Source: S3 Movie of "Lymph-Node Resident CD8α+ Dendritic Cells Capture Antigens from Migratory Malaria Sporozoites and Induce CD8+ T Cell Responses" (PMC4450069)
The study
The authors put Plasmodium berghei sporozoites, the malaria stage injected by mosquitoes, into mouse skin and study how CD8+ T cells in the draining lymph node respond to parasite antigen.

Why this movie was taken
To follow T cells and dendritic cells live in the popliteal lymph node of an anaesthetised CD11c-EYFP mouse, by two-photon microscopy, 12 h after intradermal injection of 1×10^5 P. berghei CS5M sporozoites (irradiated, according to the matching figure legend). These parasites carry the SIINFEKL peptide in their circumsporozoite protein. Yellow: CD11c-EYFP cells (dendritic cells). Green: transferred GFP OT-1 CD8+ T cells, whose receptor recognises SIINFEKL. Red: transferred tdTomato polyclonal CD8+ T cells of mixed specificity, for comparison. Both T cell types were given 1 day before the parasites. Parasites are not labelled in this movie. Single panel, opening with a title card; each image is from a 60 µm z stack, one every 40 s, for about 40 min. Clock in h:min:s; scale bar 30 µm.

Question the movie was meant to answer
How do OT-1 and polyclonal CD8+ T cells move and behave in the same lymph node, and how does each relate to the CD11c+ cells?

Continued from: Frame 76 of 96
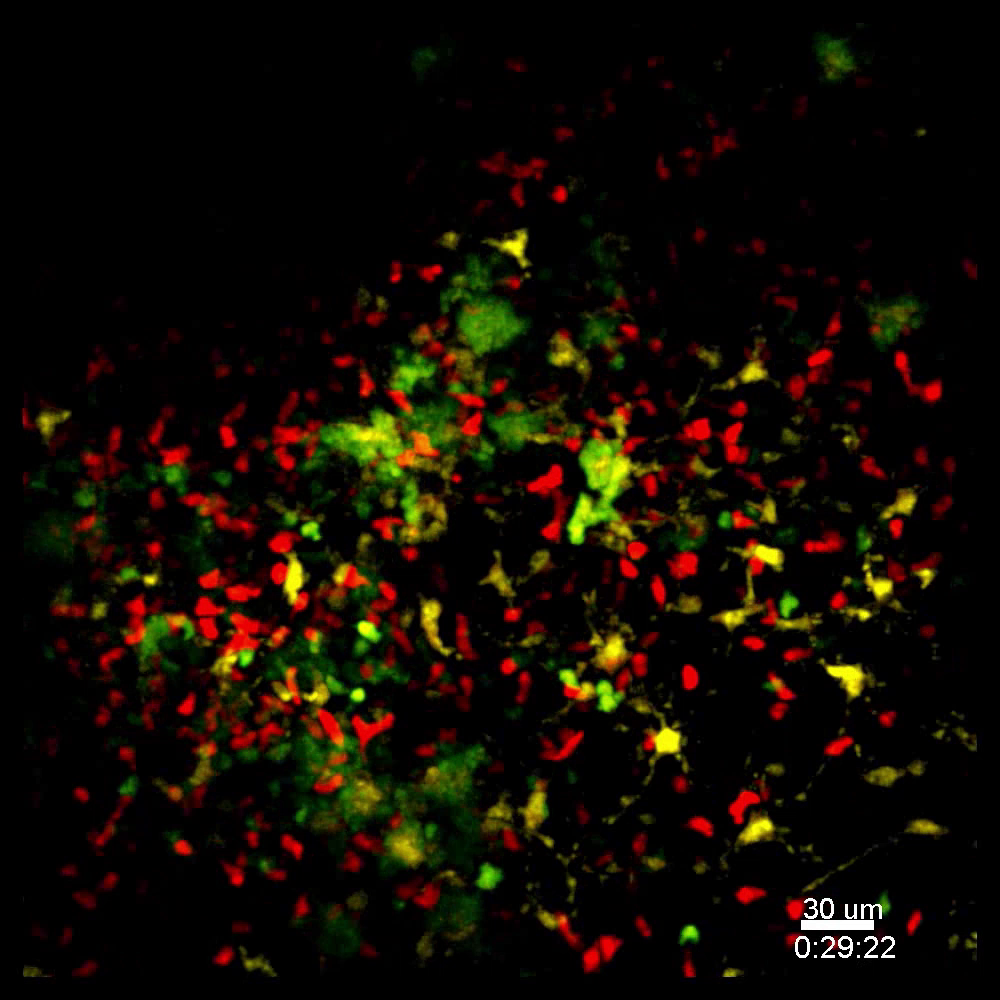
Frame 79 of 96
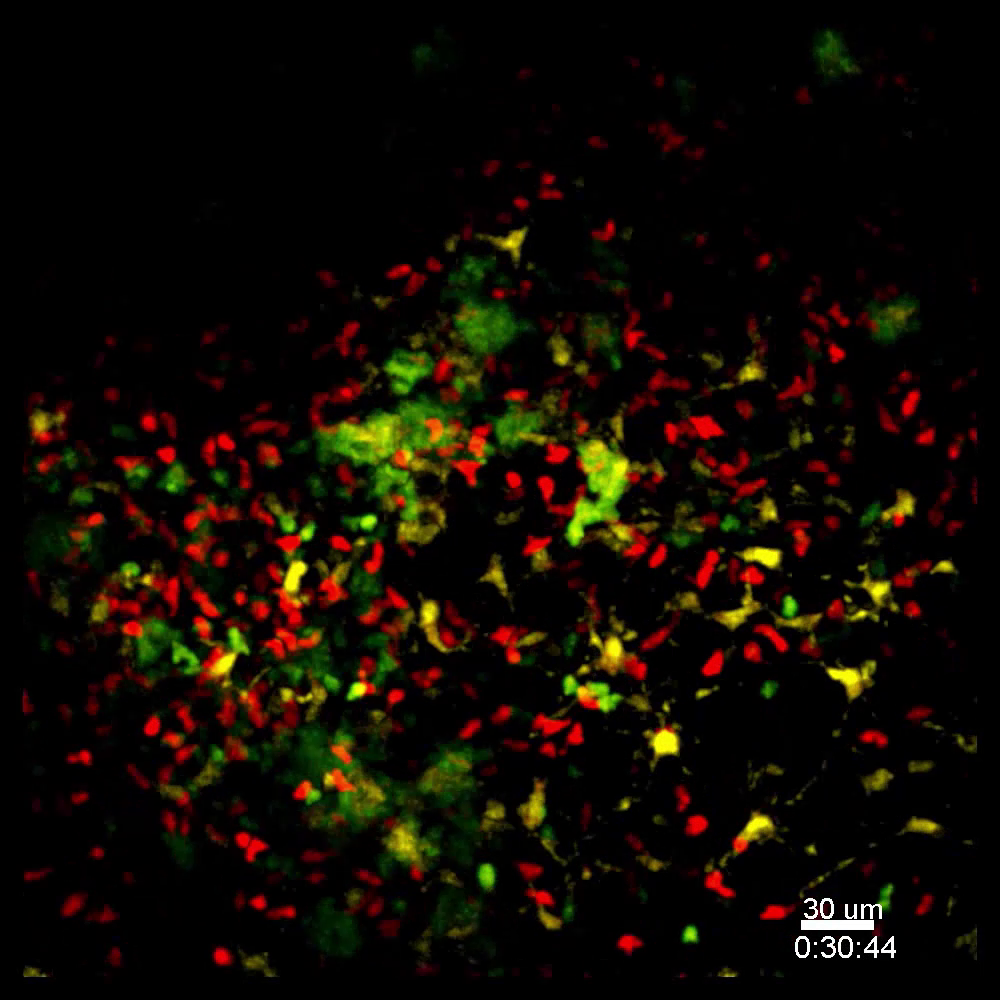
Antigen-driven holding passes thirty minutes, and the newer OT-1 cluster just above the left-hand one is now dense, about 20 µm across. It began as a few cells some ten minutes ago, which fits step-by-step gathering on a presenting cell, although a depth shift may contribute.

The left-hand cluster shows that its edge is flexible while its core stays anchored. OT-1 cells along its lower left side briefly form an arc around a gap, then the gap fills within 40 s, so they are probably jostling or extending over a presenting cell. The central cluster again runs from upper mass to lower tip without a break, and the lone OT-1 cells near the lower edge barely move.

Above the spindly CD11c+ cell, two OT-1 cells now stand apart, which favours my earlier alternative of a second, dimmer cell over a trailing part. A bright OT-1 cell also appears below the left-hand cluster; with no visible path, it may have risen from another depth.

The group beside the branched CD11c+ cell reshapes around an overlapping polyclonal cell without dispersing. Nearby, the star-shaped CD11c+ cell rounds up as its fine arms fade or retract.

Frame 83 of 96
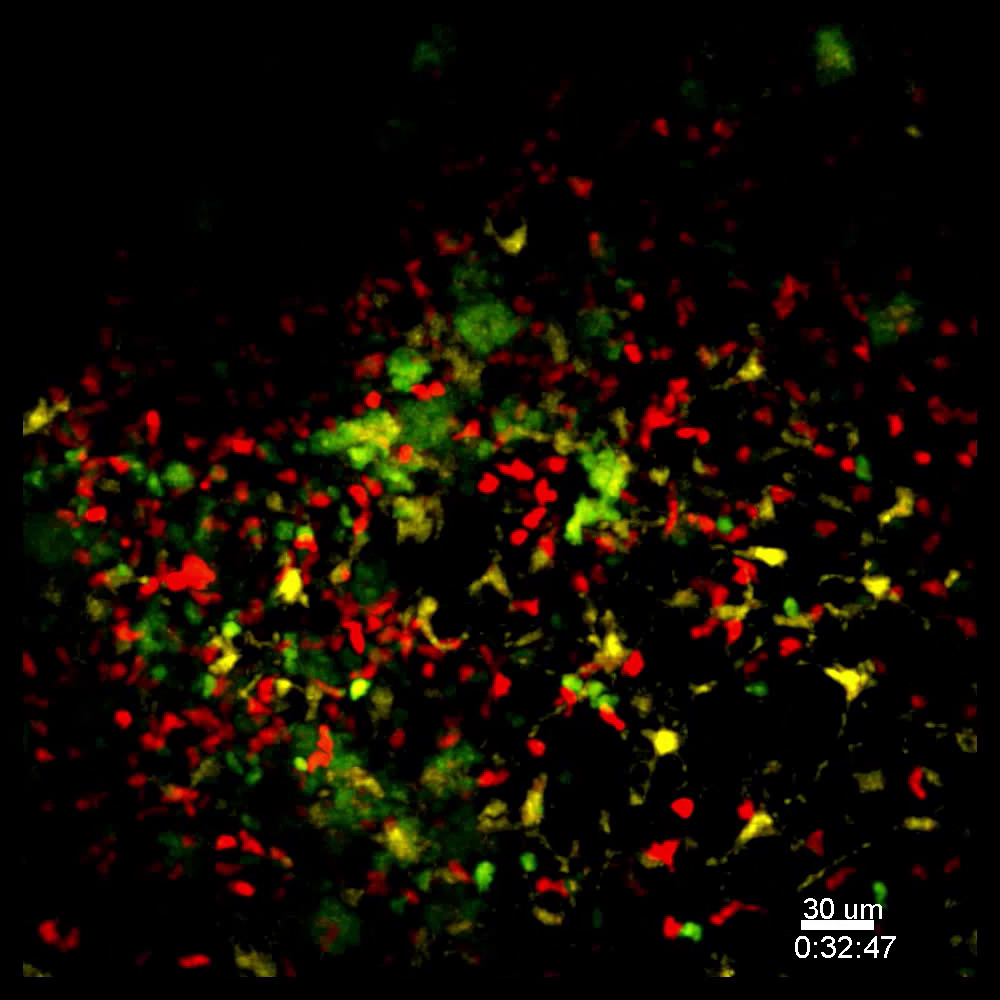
Antigen-driven holding passes thirty-two minutes, while a chance grouping of polyclonal CD8+ cells tests the contrast. Several polyclonal cells bunch into a clump about 20 µm wide on the left side of the node, with no obvious CD11c+ core. Crowding or overlap in depth probably explains it, and whether it lasts will show if it resembles the OT-1 clusters.

The OT-1 group beside the branched CD11c+ cell again becomes a line of rounded cells. The polyclonal cell that covered its middle is no longer there, and others now flank its ends. Below the left-hand cluster, the bright OT-1 cell that had just appeared elongates and is then lost, so it was probably passing through, whereas another OT-1 cell farther down hardly moves.

The spindly CD11c+ cell broadens while both OT-1 cells remain above it. The uppermost CD11c+ cell curls two arms around a dark gap, perhaps cupping an unlabelled cell.

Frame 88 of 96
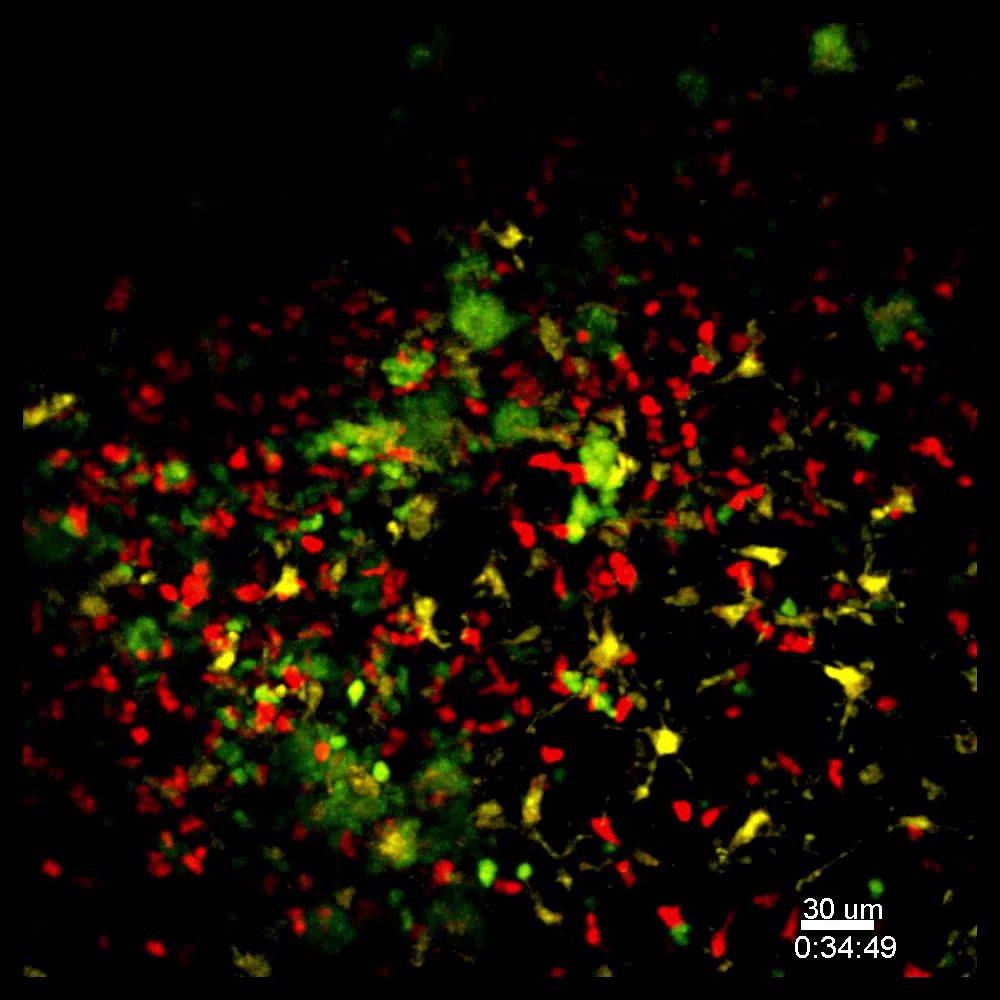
Antigen-driven holding passes thirty-four minutes, while the polyclonal clump lasts longer than a passing encounter should. It keeps its place for about two and a half minutes, its outline changing in every image, and by the end it is narrowing but still recognizable. Crowding or overlap in depth still fits, because its members keep moving; a longer stay would be needed to resemble the OT-1 clusters. Another polyclonal crowd, beside a hooked CD11c+ cell, disperses.

The OT-1 groups keep their places, including the newer cluster above the left-hand one. Polyclonal cells beside the central cluster regroup until one elongated cell reaches its flank; whether it stays is untested. A bright lone OT-1 cell above the deeper lower clusters rounds and stretches without moving more than a few micrometres, perhaps held by a dim CD11c+ process nearby. Two other OT-1 cells appear abruptly over those clusters, so they may be mobile cells arriving from another depth.

Dendritic cells keep remodelling: the star-shaped cell shows its fine arms again after rounding up, while the uppermost CD11c+ cell opens its curled arms within about a minute, making any cupping brief.

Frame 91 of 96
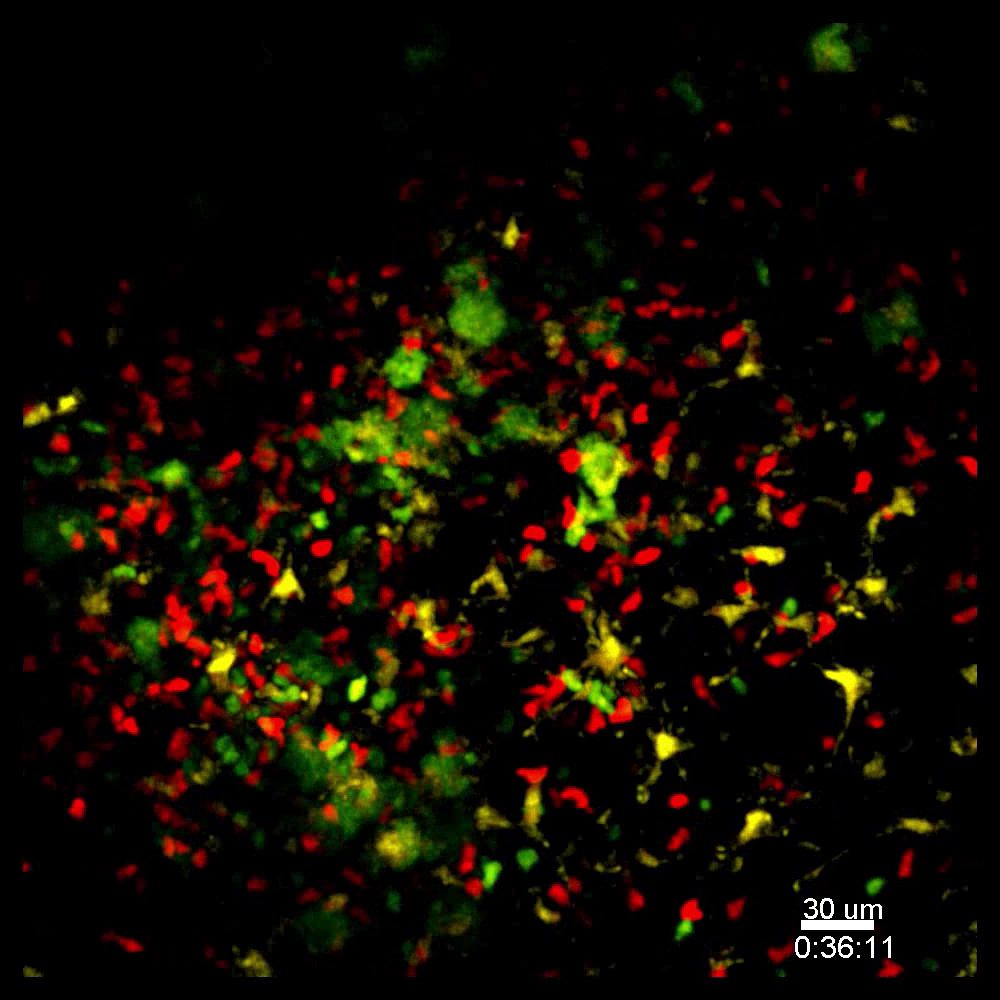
Antigen-driven holding passes thirty-six minutes, and the polyclonal clump on the left side of the node now comes apart: it opens into separate cells and shifts away. It lasted about three minutes, far less than the OT-1 clusters.

The central cluster is bordered by a CD11c+ cell on its right flank, whose CD11c-EYFP signal curves along the upper mass as a rim. This fits a dendritic cell that OT-1 cells are gripping from one side, although depth overlap and spectral overlap leave contact unproven. Polyclonal cells still occupy the opposite flank, but their shapes and positions change so much that I cannot tell whether the elongated cell stayed or was replaced.

The bar beside the branched CD11c+ cell also keeps its place while polyclonal cells bunch at both ends. Of the two OT-1 cells that appeared over the deeper lower clusters, one is lost within about 40 s, supporting transit, while an OT-1 cell remains near the other's position and elongates.

A polyclonal cell now curves around the hooked CD11c+ cell's lower arm, so close contact is available to non-specific cells; its duration is untested. The uppermost CD11c+ cell becomes compact, probably retracting its arms.

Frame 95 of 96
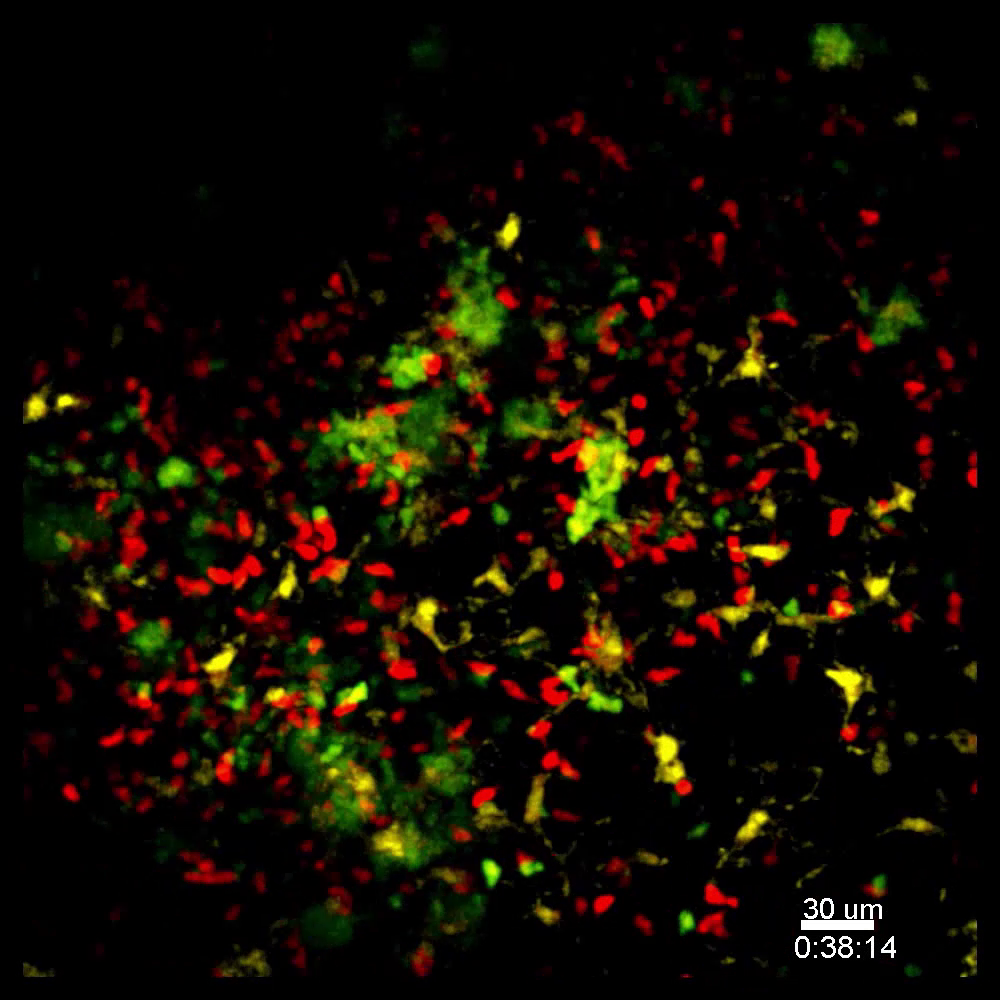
Antigen-driven holding passes thirty-eight minutes, while the polyclonal CD8+ cell curved around the hooked CD11c+ cell gives a clear contrast: its wrap is gone within about 40 s. The dendritic arm is then exposed, curling around a dark space, so even broad contact need not hold a T cell. It is not a strict rule, because the place at the left-hand cluster's flank that a rounded polyclonal cell took in the first minute is still filled.

The OT-1 bar beside the branched CD11c+ cell parts into two clumps that stay put, with the CD11c-EYFP core and its process again visible between them. A polyclonal cell lies against one clump, but the crowd at that end thins over the same two minutes. The bright OT-1 cell above the deeper lower clusters and those near the lower edge also barely move, and the newer cluster above the left-hand one remains dense.

The central cluster stays anchored as polyclonal cells change along its left flank, one of them overlapping its upper mass. The CD11c+ cell on its right flank is still there, so a presenting cell at the cluster's edge remains probable. The star-shaped CD11c+ cell becomes two-lobed as its fine arms retract or leave the imaged depth.

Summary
In this draining lymph node, T cell receptor specificity is the best explanation for which CD8+ T cells stay. By the first image, 12 h after injection, many OT-1 cells are already clustered, so for most of them the movie shows maintained arrest, not its onset. The central and left-hand clusters keep their places through 38:14, apart from about 6 µm of shared tissue drift, as does the small group beside a branched CD11c+ cell. Probably SIINFEKL–MHC class I signalling strengthens LFA-1 adhesion to presenting cells; neither is imaged.

The held cells are not frozen. The small group is a joined string at 8:52, separate rounded cells at 20:30 and two clumps by 38:14, always around a CD11c-EYFP core with a fine process. One further cluster seems to assemble during the movie, just above the left-hand one. A minority of OT-1 cells crawl, some at about 8–10 µm/min, probably still searching.

Most polyclonal CD8+ cells move through the same tissue, and their crowds usually break up within one to three minutes, but a minority linger for ten minutes or more. Most dendritic cells keep their bodies nearly fixed while remodelling their processes.

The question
OT-1 cells mostly hold still; polyclonal cells mostly do not. After 3.4 min, a cell-sized OT-1 signal is found within 2.5 µm of its old place in 26% of cases, against 10% for polyclonal cells and 6–7% by chance. Both types reach CD11c+ cells. OT-1 groups persist around or beside CD11c-EYFP signal, while many polyclonal contacts end quickly, as around frames 41 and 91–95. The exceptions matter: a place at the left-hand cluster's flank stays filled by what looks like one polyclonal cell almost throughout. Polyclonal cells also appear to stay on the branched CD11c+ cell for about 22 min and beneath another CD11c+ cell for about 30 min.

The movie answers the behavioural contrast clearly, but the CD11c+ relationship only partly. Depth projection and GFP–EYFP overlap leave cluster cores uncertain, antigen is unlabelled, and no antigen-free control is shown. In Toxoplasma-infected nodes, OT-1 cells slow from 8.7 to about 4.5 µm/min with antigen, yet infection alone also alters T cell movement (PMC2700268). The polyclonal cells moving here argue against a general halt, but the movie alone does not prove specificity.

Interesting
1. OT-1 cells repeatedly loosen and regroup beside the branched CD11c+ cell without dispersing. They may crawl along a shared dendritic process, perhaps exchanging access to antigen. The reshaping and the lasting process are clear; contact is only probable. Single-cell 3D tracking with a spectrally separate dendritic marker, plus LFA-1 or MHC class I blockade, would test this.

2. A compact OT-1 cluster grows just above the left-hand cluster, from faint signal at about 14 min through a 10 µm patch at 20 min to about 20 µm by 31 min. Neighbouring CD11c+ bodies and OT-1 clusters change far less, which favours recruitment, with moderate confidence. Depth drift remains possible, since a distant cluster at the upper right also brightens while a nearer one there fades. Drift-corrected 3D cell counts, with and without CCR5 or CXCR3 ligand blockade, would separate these.

3. A few polyclonal cells linger beside OT-1 clusters or CD11c+ cells. They may carry a matching receptor, respond to signals from the cluster, or simply be successive cells at one favoured place; the lasting occupation is fairly certain, the cause is not. Calcium or Nur77 reporters in both populations would distinguish antigen signalling from trapping, and would also show whether the mobile OT-1 cells have already been signalled.

